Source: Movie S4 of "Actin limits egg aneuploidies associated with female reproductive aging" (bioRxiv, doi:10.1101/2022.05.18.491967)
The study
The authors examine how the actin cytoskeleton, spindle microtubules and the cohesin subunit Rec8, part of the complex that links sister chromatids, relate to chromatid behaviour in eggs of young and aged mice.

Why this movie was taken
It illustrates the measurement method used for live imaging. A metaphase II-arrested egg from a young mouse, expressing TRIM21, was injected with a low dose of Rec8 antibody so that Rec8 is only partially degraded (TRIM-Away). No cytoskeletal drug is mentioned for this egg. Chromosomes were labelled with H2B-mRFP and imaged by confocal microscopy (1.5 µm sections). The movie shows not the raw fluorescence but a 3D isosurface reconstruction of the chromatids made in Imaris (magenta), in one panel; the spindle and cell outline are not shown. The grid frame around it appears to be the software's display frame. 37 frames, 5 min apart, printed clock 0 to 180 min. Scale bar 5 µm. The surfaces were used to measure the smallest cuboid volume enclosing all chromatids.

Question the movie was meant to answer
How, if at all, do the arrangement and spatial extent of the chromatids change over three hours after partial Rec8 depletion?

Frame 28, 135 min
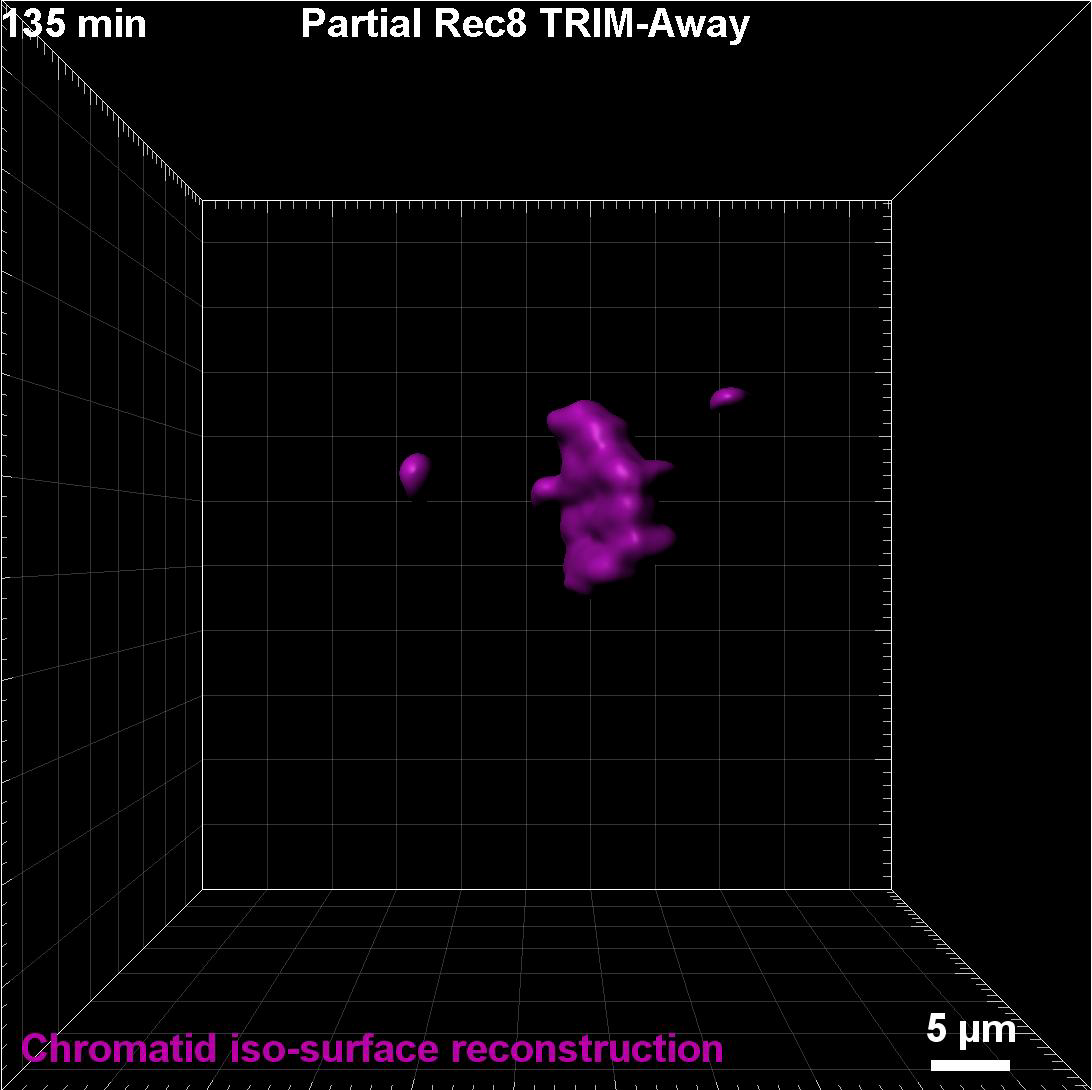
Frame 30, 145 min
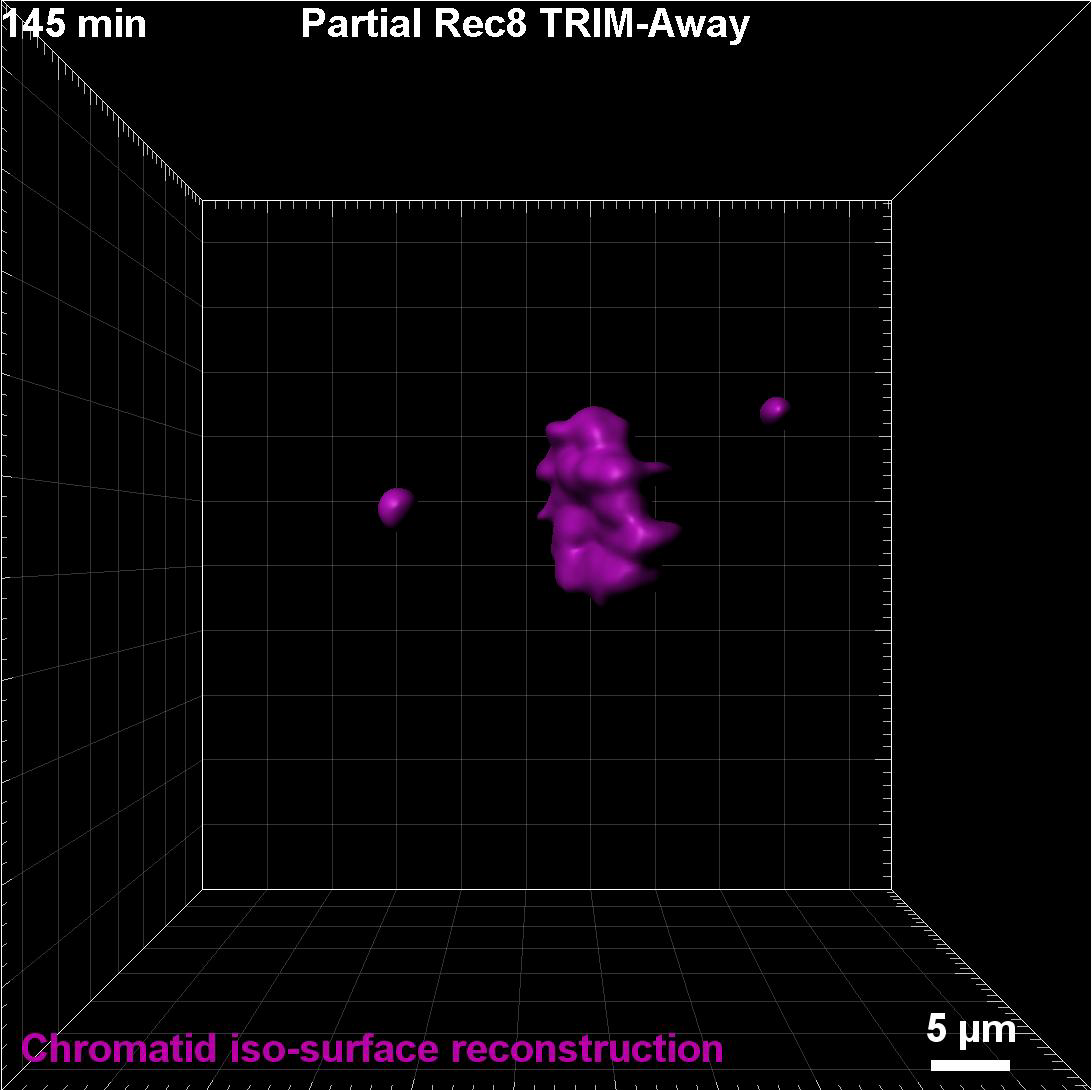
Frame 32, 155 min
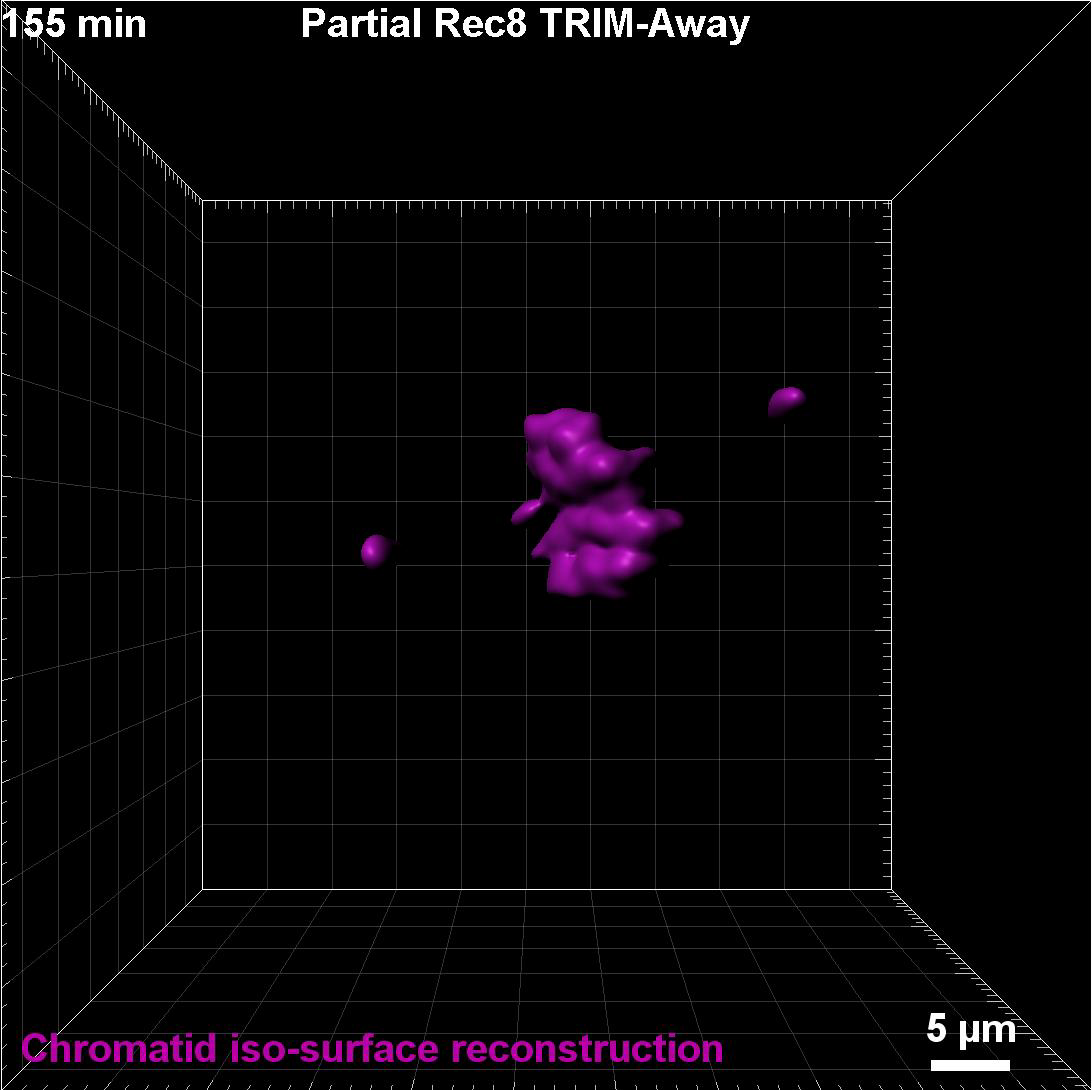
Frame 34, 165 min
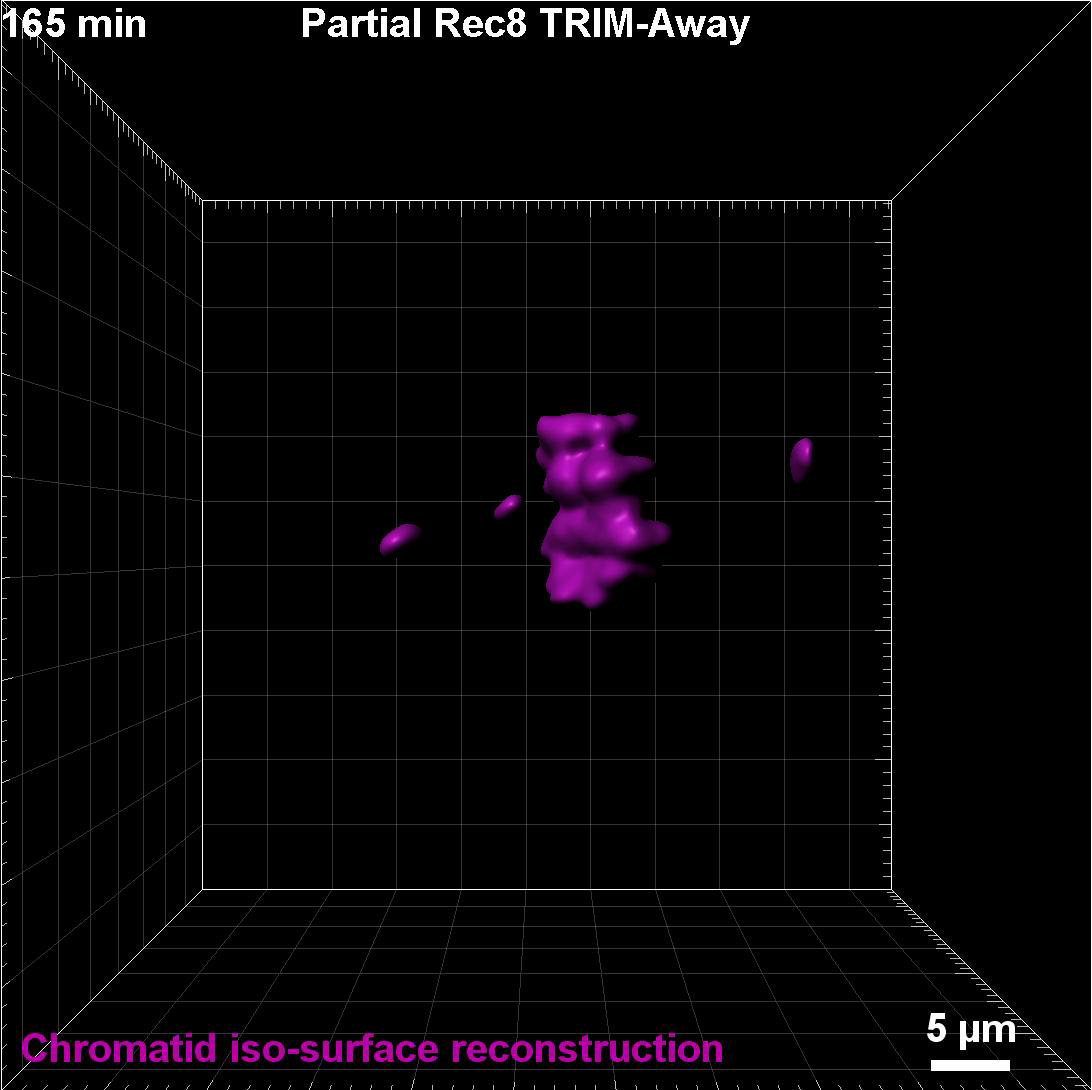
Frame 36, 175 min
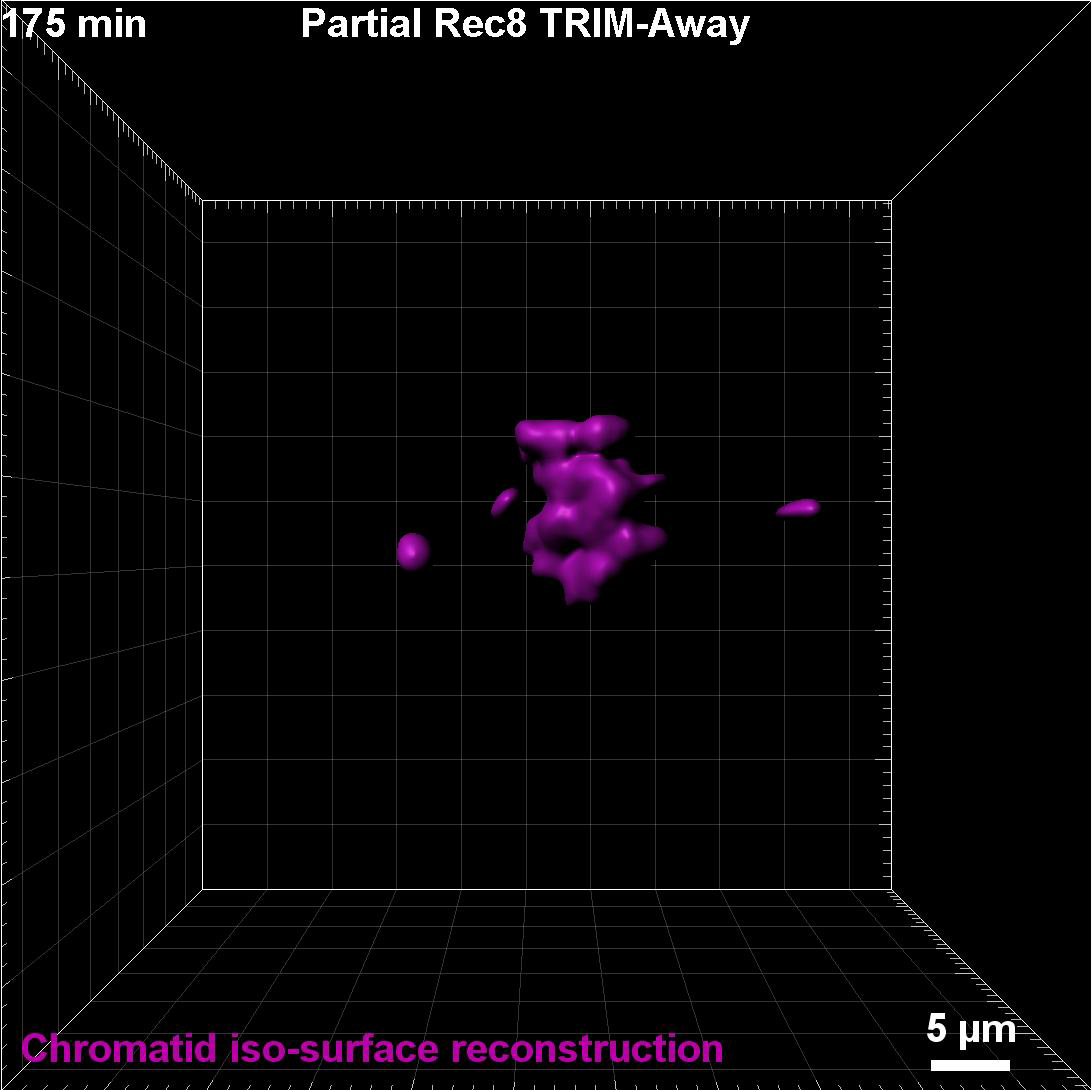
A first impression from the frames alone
Escapees leave near one end of the plate but end up level with its middle, one sweeping early and one late. Frames: both escapees start beside the cap. One moves outward and sideways together, shifting roughly 7 µm along the plate's length between 120 and 155 min, to about mid-plate level or slightly beyond. The other runs out at cap level and only after 155 min drops by a similar amount, ending near mid-plate level. The notes treat parts of this as spindle rotation, but the cap does not make a matching shift. Because the two sweeps go the same way at different times, one rigid rotation does not explain them. Inference: both paths may converge from the spindle's edge toward its axis. One would follow inward-curving fibres, while the other reaches the edge of a broad pole and then glides across it.

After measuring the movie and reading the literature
Two stray egg chromatids shift sideways in turn
In one egg, two single chromatids that left the inner edge of the chromosome plate both ended up near the level of its middle, one shifting sideways as it travelled outward and the other about half an hour later, when it had almost stopped moving outward.

When an arrested mouse egg loses part of its Rec8, single chromatids break from the metaphase plate and travel outward. The first reader noticed that two of them left beside one end of the plate yet finished near the level of its middle, at different times. This is real for both of the two far escapees in this one egg. Movie S3 is the raw fluorescence of the same egg, shown the other way up. It reveals that both left from the edge facing the egg interior and later moved toward the cortex.

In plate-fixed coordinates, the left chromatid shifted 4.2 um sideways between 120 and 155 min while moving out from 4 to 12 um. The right shifted only 1.0 um in that time although it travelled almost as far. From 155 to 180 min the right moved 5.8 um sideways with 1.3 um of further outward movement, while the left moved 1.1 um. With an untilted axis the main shifts are 5.9 and 5.4 um, and the rendering gives the same order. The plate hardly moved, so drift is not the cause. In-plane rotation would send chromatids on opposite sides opposite ways, and rolling of the whole spindle would shift both together. The reader was right to reject one rigid rotation.

The cause is untested, because this egg has no spindle label and neither movie gives depth. Travel along fibres converging on a pole fits the left chromatid and one interior-edge escapee in each of two other eggs, S5 with actin intact and S7 under cytochalasin D. The evidence against it is also clear: the right chromatid barely converged as it travelled, and cortical-side escapees in S7 stayed 4-7 um off axis. All the inward shifts counted point to the cortex, so a pull toward the cortex (PMC8448345) is not excluded, though the S7 case argues against an actin-only cause. The late shift of the right chromatid has no clear repeat. Crossing of a broad pole, a bending pole, circling in depth and cortical pull all remain open.

Fig. 2b contains stills of this egg in which the change of level can be seen. The text, Methods and the other figures on this experiment treat scatter volume, speed and realignment only. The published version and a successor paper add no path geometry in the passages read. Poleward movement itself is long known. What is left as new is a staggered lateral path in one egg, a modest new case of a known kind.

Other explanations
1. Rigid rotation in the image plane. Against: both chromatids shift toward the cortex although they lie on opposite sides of the plate; rotation would send them opposite ways. Likelihood 3%.
2. Roll of the whole spindle about its long axis. For: would carry both the same way in projection. Against: would act on both at once, but the shifts are staggered by about 30 min. Separate, unsynchronised circling of each chromatid in depth is not excluded. Likelihood 10-15% (mostly the second form).
3. Cortex-directed flow or actin-cap attraction (described in PMC8448345). For: both shifts point to the cortex; with the plate-axis frame the right one passes mid-plate by up to 3 um. The three independent-egg and same-egg inward curves also all point to the cortex, so convergence and cortexward motion are not separated by them; and cortical-side escapees in S7 do not come back to the axis. Against: one inward shift occurs under cytochalasin D; flow should act on both chromatids at once. Likelihood 20-25%, mainly for the late right shift.
4. Bending or reshaping of one pole that carries the right chromatid. For: single-sided and late. Against: no direct evidence; no label. Likelihood 15-20% for the right shift.
5. Rendering or camera artefact. Against: same tracks in the raw movie. Likelihood 1%.

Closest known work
Nearest: PMC9858517 (opened in passages), the published version of this study. Same: 3D tracking of escaped chromatids moving from the equator and returning; it also says, citing earlier work, that misaligned chromosomes after spindle-actin disruption cycle randomly through the spindle. Left as new: the lateral path of two chromatids relative to the plate, and its staggered timing.
PMC12618256 (opened in passages): same group, REC8 degradation and scattering. Differs: counts and volumes, no path shape in passages read.
PMC8448345 (opened in passages): cortex-directed attraction and flow acting on chromosomes in mouse eggs, basis of rival 3. Differs: whole spindles and anaphase clusters.
PMC2664963 (opened in passages): poleward movement of DNA beads and chromosomes in activated eggs. Differs: anaphase; no lateral path in passages read.
PMC5372008 (not opened; abstract): review of chromosome-to-pole movement, the general behaviour this belongs to.

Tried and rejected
Gradient-based fibre direction was unstable from frame to frame before about 135 min and was not used. S10 plate axis could not be defined after about 50 min because the plate dispersed. S7 tracks after about 130 min are unreliable as the plate breaks up and its fitted axis swings; with a moving axis its cortical-side chromatids seemed to sweep inward, with a fixed axis they do not, so this was dropped as support and counted against. Detections near lateral +20 um in S5 and S7 are annotation text or scale bar. S6 not measured: few escapee frames and repeated frames at 170 min. Measurements against the reading: right chromatid's weak convergence while travelling; S7 cortical-side escapees; the third, near chromatid of this egg, which drifts slightly away from the axis (0.6 to 1.7 um, 160-180 min); a first S5 escapee (about 1 um off axis) and first S7 right escapee (about 2 um off axis) that ran out with no clear lateral change.

